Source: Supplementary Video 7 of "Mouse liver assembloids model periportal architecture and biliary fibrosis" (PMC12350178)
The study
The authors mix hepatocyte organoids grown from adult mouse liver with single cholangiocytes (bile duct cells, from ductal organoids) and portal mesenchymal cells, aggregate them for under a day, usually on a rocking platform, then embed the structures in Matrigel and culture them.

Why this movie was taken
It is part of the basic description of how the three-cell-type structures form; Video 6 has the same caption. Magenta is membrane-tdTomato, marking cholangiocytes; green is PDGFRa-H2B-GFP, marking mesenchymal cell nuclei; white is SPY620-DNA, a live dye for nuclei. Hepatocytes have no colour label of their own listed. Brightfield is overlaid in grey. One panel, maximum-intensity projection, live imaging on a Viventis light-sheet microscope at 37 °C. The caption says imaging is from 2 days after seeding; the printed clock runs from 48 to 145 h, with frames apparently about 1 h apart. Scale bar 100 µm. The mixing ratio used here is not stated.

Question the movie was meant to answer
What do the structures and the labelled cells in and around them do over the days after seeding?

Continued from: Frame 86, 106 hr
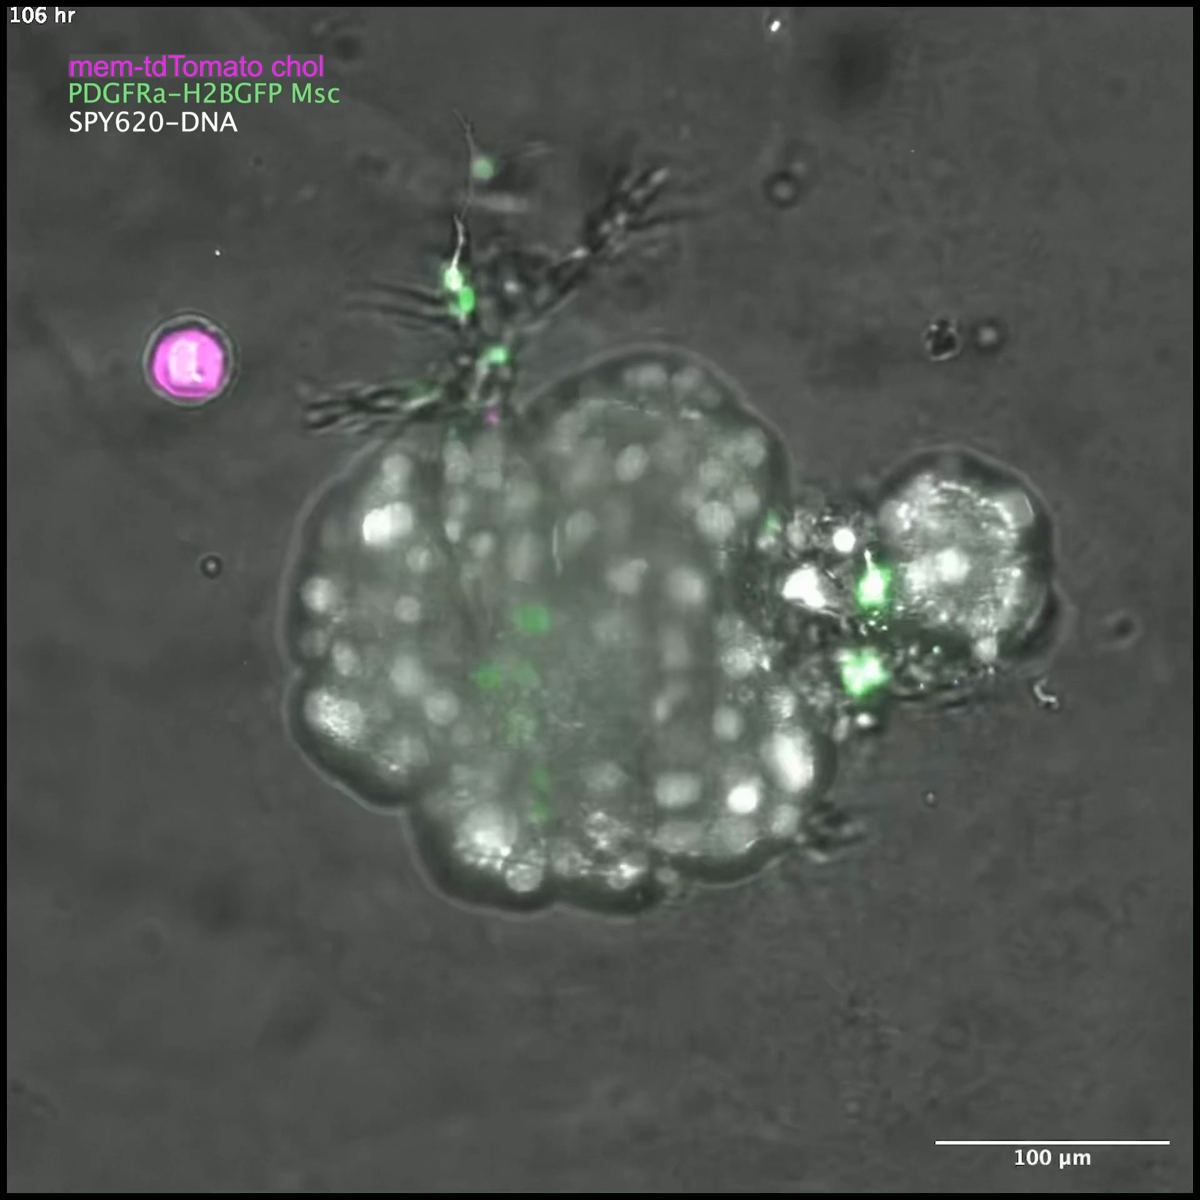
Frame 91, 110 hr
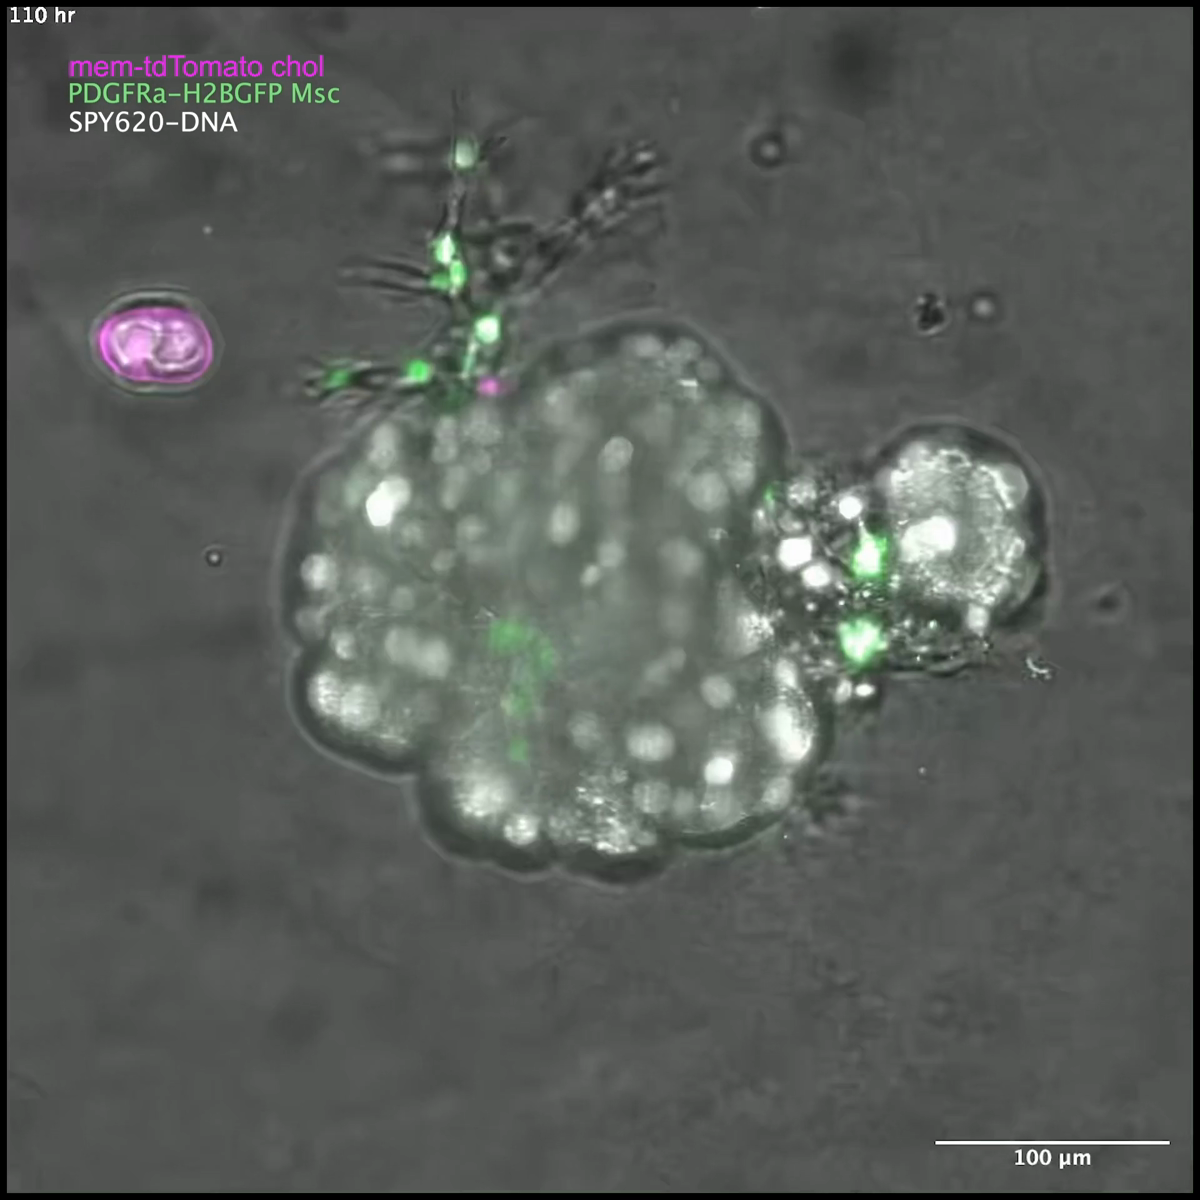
The lone cholangiocyte structure enlarges in outline again, and this happens without contact with other labelled cells. After 107 h it goes from round to oval, reaching about 50 by 35 µm, and one inner tdTomato ring gives way to two linked loops by 109–110 h. These could be membranes around a folded lumen, paired lumens or new cell borders. Fluid uptake fits the repeated compaction and swelling. An elongated cluster turning side-on would also lengthen and dim it, so volume gain is unproven.

Mesenchymal cells within the large body's outline draw together, their PDGFRa-H2B-GFP nuclei going from a span of about 75 µm to 50 µm. The uppermost shifts furthest, though some hepatocyte nuclei also move, so crawling and carriage may combine.

The tdTomato remnant at the upper edge brightens as nearby reporter-positive nuclei sharpen, so depth contributed to its fading and my earlier reading of death is less secure. The joined condensed nuclei in the gap resolve into two again, weakening the idea that pulling gathered them.

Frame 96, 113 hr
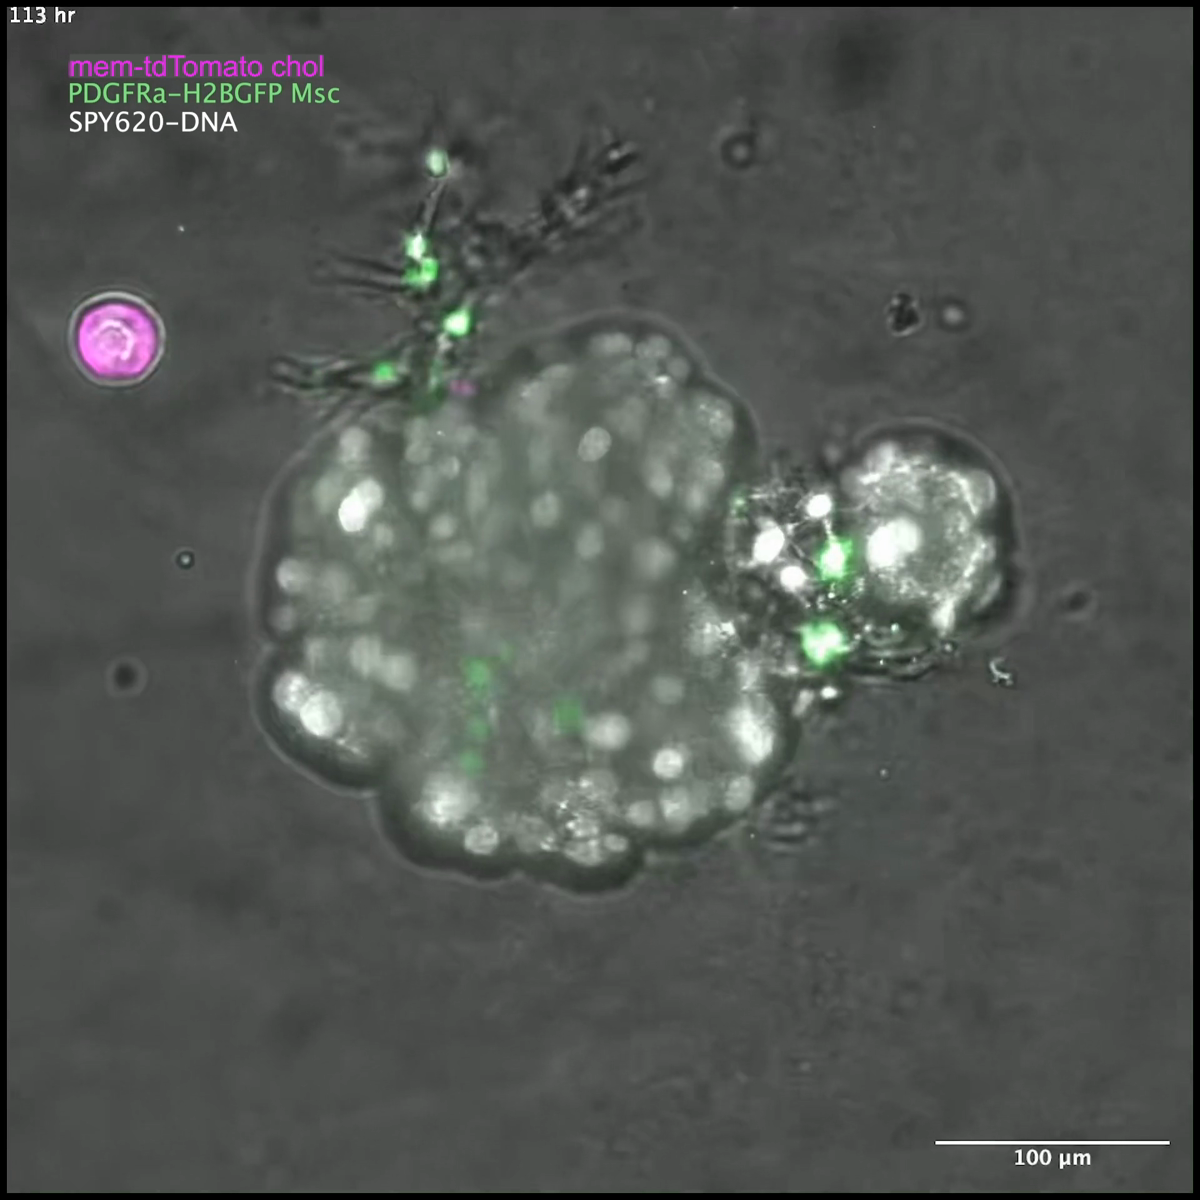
The large body gives another strong sign of proliferation, since a presumed hepatocyte near its gap-facing margin probably divides. A round, pale nucleus at 110 h becomes bright and compact at 111 h, and by 112 h two smaller bright nuclei flank its position, about 20–25 µm apart. By 113 h they fade, as decondensing daughter nuclei would. Hourly frames miss anaphase itself, so overlapping nuclei cannot be fully excluded. In the lower lobe, the nucleus that stayed compact for over 30 h pales at 111 h without breaking up. It has therefore probably relaxed its chromatin, or at least was not fragmenting in apoptosis.

Mesenchymal cells within the body's outline are not simply gathering. One PDGFRa-H2B-GFP nucleus leaves the cluster and travels roughly 30 µm toward the lower margin, mostly between 111 and 112 h, then nearly stops. Hepatocyte nuclei beside it move far less, which favours crawling in a burst.

The lone cholangiocyte structure is nearly round with one broad tdTomato loop at 112 h, about 42 by 38 µm, then shrinks to about 36 by 34 µm around a small loop at 113 h. Both axes fall within an hour and the membrane signal brightens, so luminal fluid loss explains this better than turning.

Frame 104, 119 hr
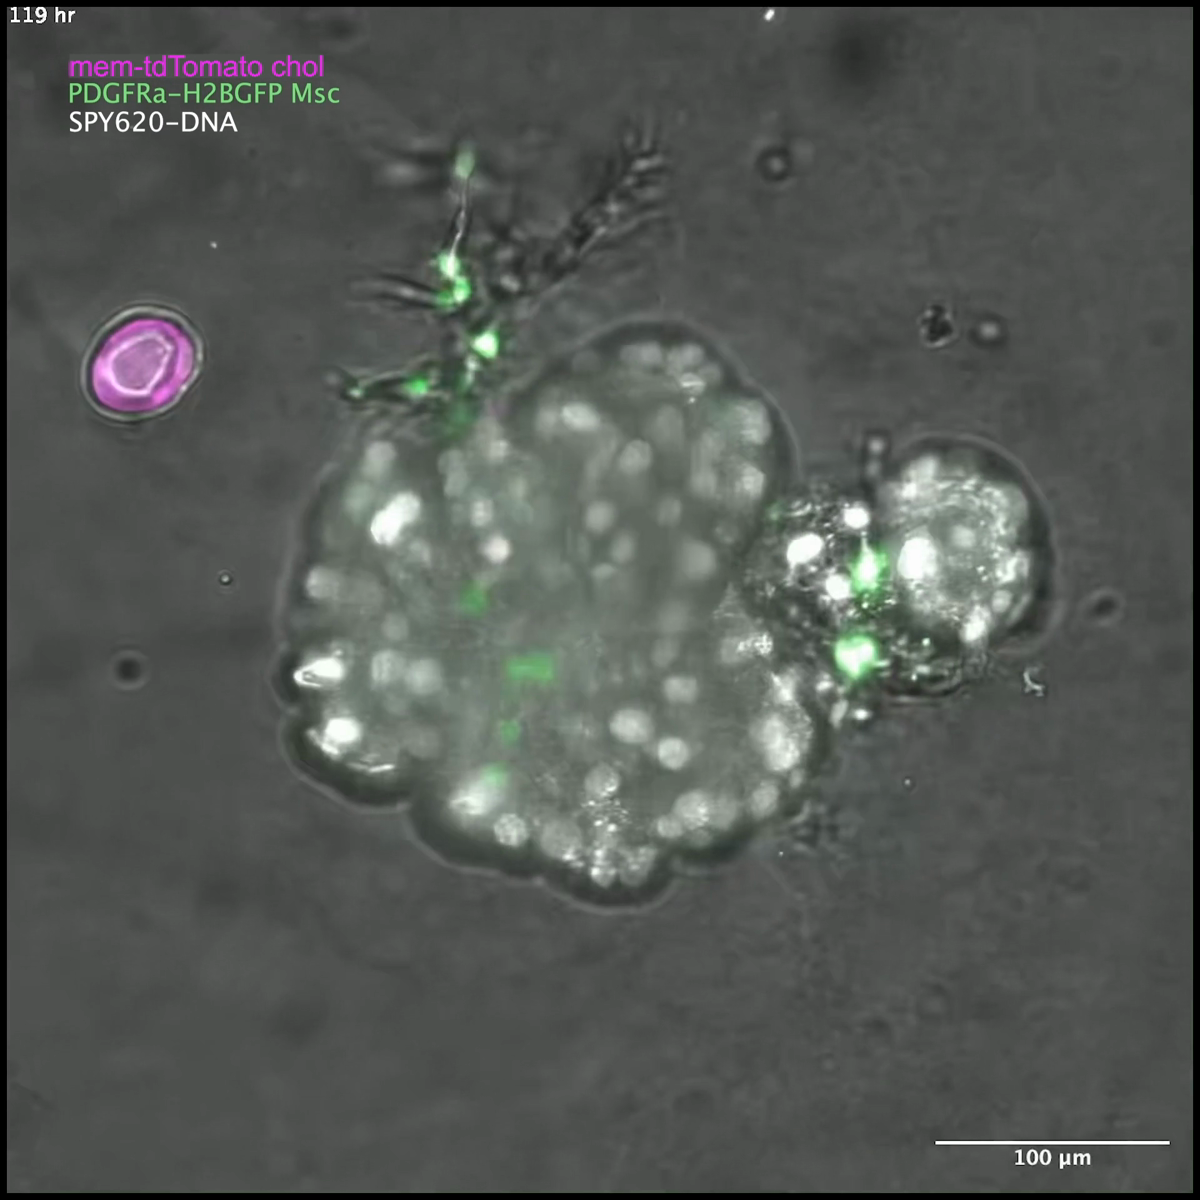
The lone cholangiocyte structure now looks most like a hollow cyst. Its small inner loop widens into one broad polygon, roughly 28 by 20 µm by 119 h, while the whole structure grows steadily to about 48 by 38 µm. It remains clearly wider than at 113 h even when nearly round at 117–118 h, so rotation alone fits poorly, and slow fluid-driven lumen expansion fits well. Separate cells and apical polarity remain unresolved.

Within the large body's outline, the mesenchymal cell that had moved toward the lower margin probably reverses. Its PDGFRa-H2B-GFP nucleus travels about 30 µm back toward the others by 115 h, then stays beside another nucleus. Meanwhile the uppermost nucleus leaves the group and travels about 35 µm away from it, mainly at 114–117 h. Opposite movements, with other reporter-positive nuclei nearly still, favour individual crawling over carriage and suggest exploration rather than directed migration.

The edge tdTomato remnant is lost after 117 h, but neighbouring reporter-positive nuclei dim at the same time and it has returned before, so depth explains the loss at least as well as clearance. The outer processes make no clear advance, and the gap stays open.

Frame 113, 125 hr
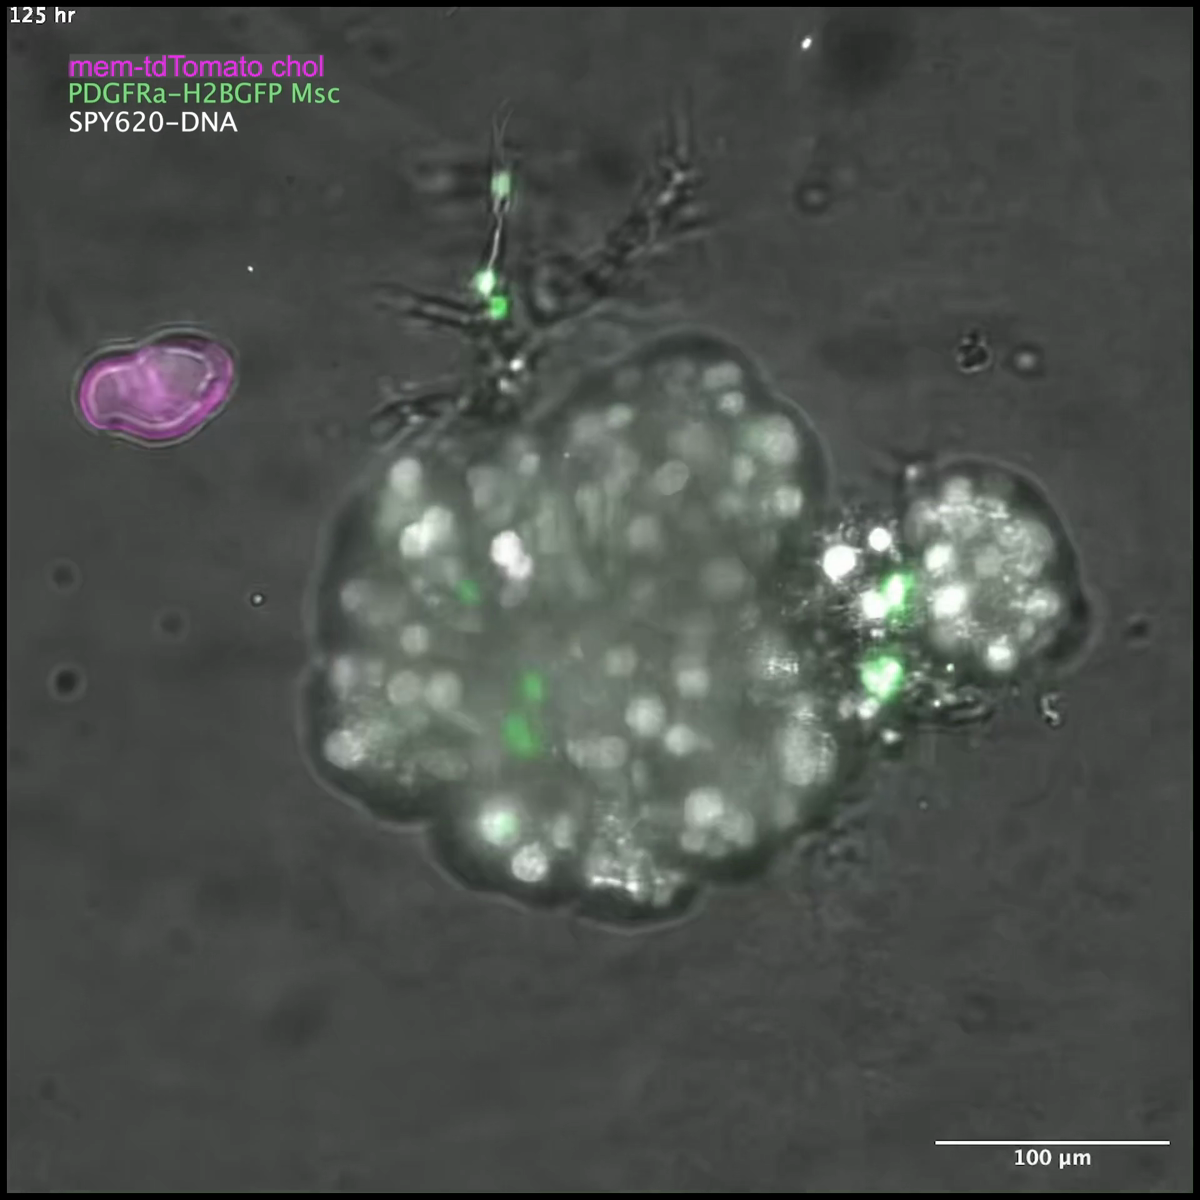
The lone cholangiocyte structure swells steadily as a cyst. It grows from about 47 by 38 to 56 by 43 µm by 123 h, while at 120–122 h two inner tdTomato loops lie side by side and at 123 h one broad contour replaces them. Two lumens merging would look like this; a folded lumen opening out is the alternative. At 125 h the contour nearly fills a bean-shaped outline about 65 by 40 µm, with a waist and a thin rim; the waist may be buckling or early budding.

In the smaller body, a large bright DNA mass gives way at 124 h to two about 20 µm apart, probably a division, although it had already been bright for hours. In the large body, two nuclei that lay about 15 µm apart at 121 h come into contact from 123 h and brighten together. That could be death, but synchronous brightening also fits one binucleate hepatocyte condensing both nuclei for mitosis.

Mesenchymal nuclei within that body's outline realign into a row, then bunch again. At the upper edge, some reporter-positive nuclei disappear, probably out of depth, while a thin process now reaches some 30 µm beyond the stationary outermost nucleus.

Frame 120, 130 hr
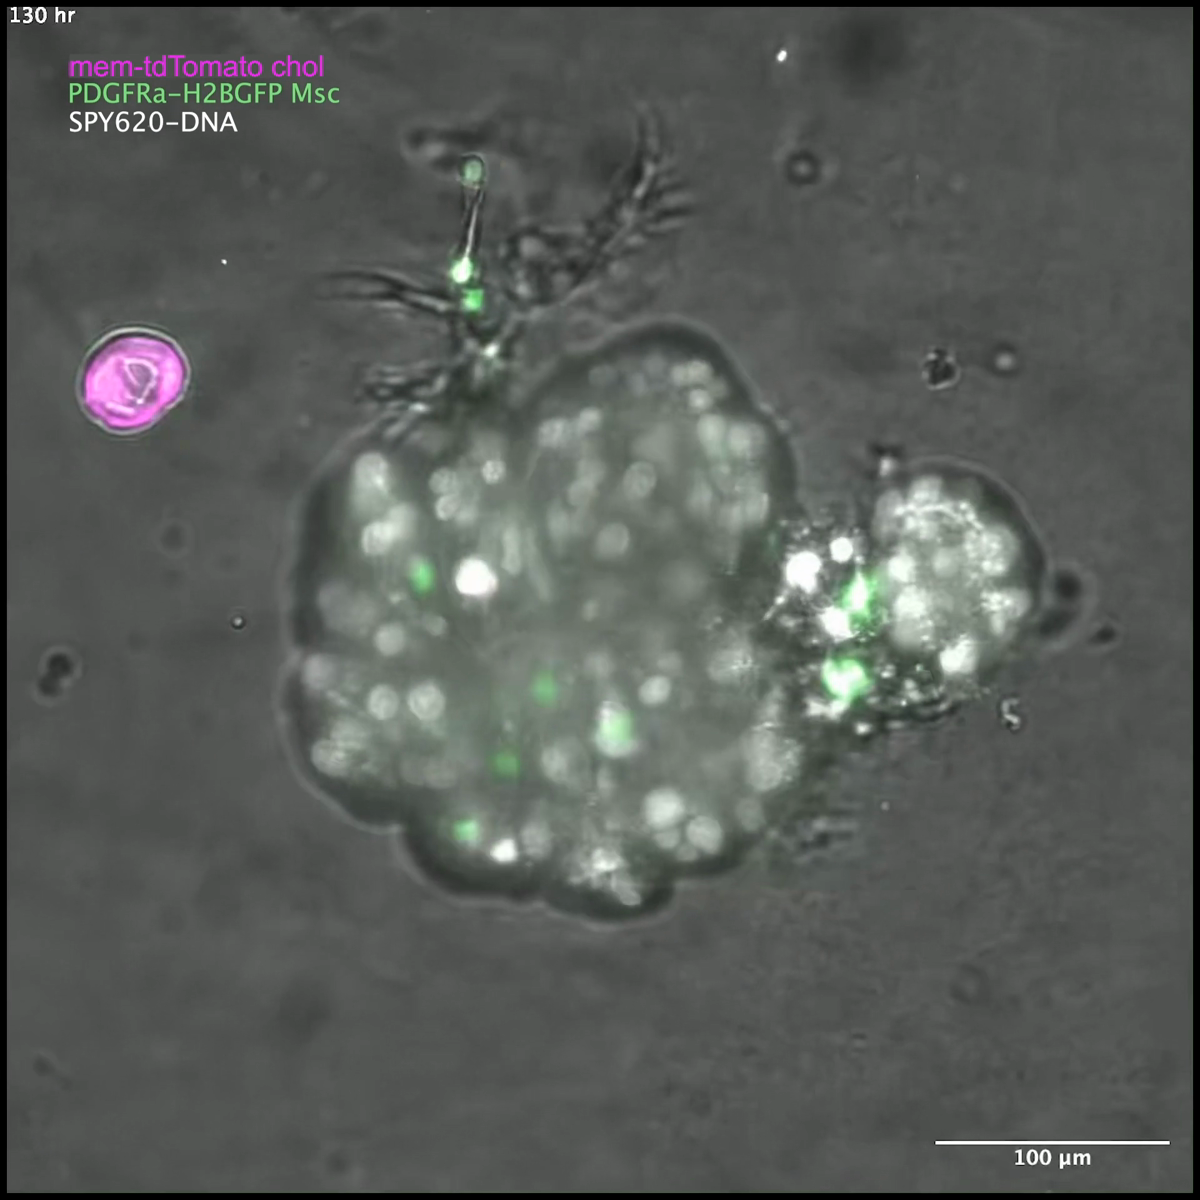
The lone cholangiocyte structure goes through a clear collapse and partial refilling, strengthening the case for a fluid-filled cyst. Between 125 and 127 h the bean becomes a compact sphere about 38 µm across, its projected area nearly halved, with folded tdTomato membrane inside. It then widens to about 46 by 38 µm by 130 h as a small polygonal lumen reopens. Rotation could explain some rounding, but not easily the fast fall and slow rise. The waist has gone, so it was not a stable bud.

In the large body, a hepatocyte near the gap-facing margin probably divides quickly. Two touching bright DNA masses at 126 h lie about 20 µm apart at 127 h and pale by 128 h. Deeper in the body, the touching bright pair becomes one bright mass. This could be condensation in death, or the two nuclei of a binucleate cell sharing one mitosis, since the mass stays smooth and does not fragment.

One PDGFRa-H2B-GFP signal there elongates, then resolves into two nuclei that separate to nearly 50 µm. Overlapping cells or an unseen division could explain this; one then crawls away. At the upper edge, the fine tip beyond the outermost nucleus is lost, probably retracted, while a sideways process extends about 15 µm.

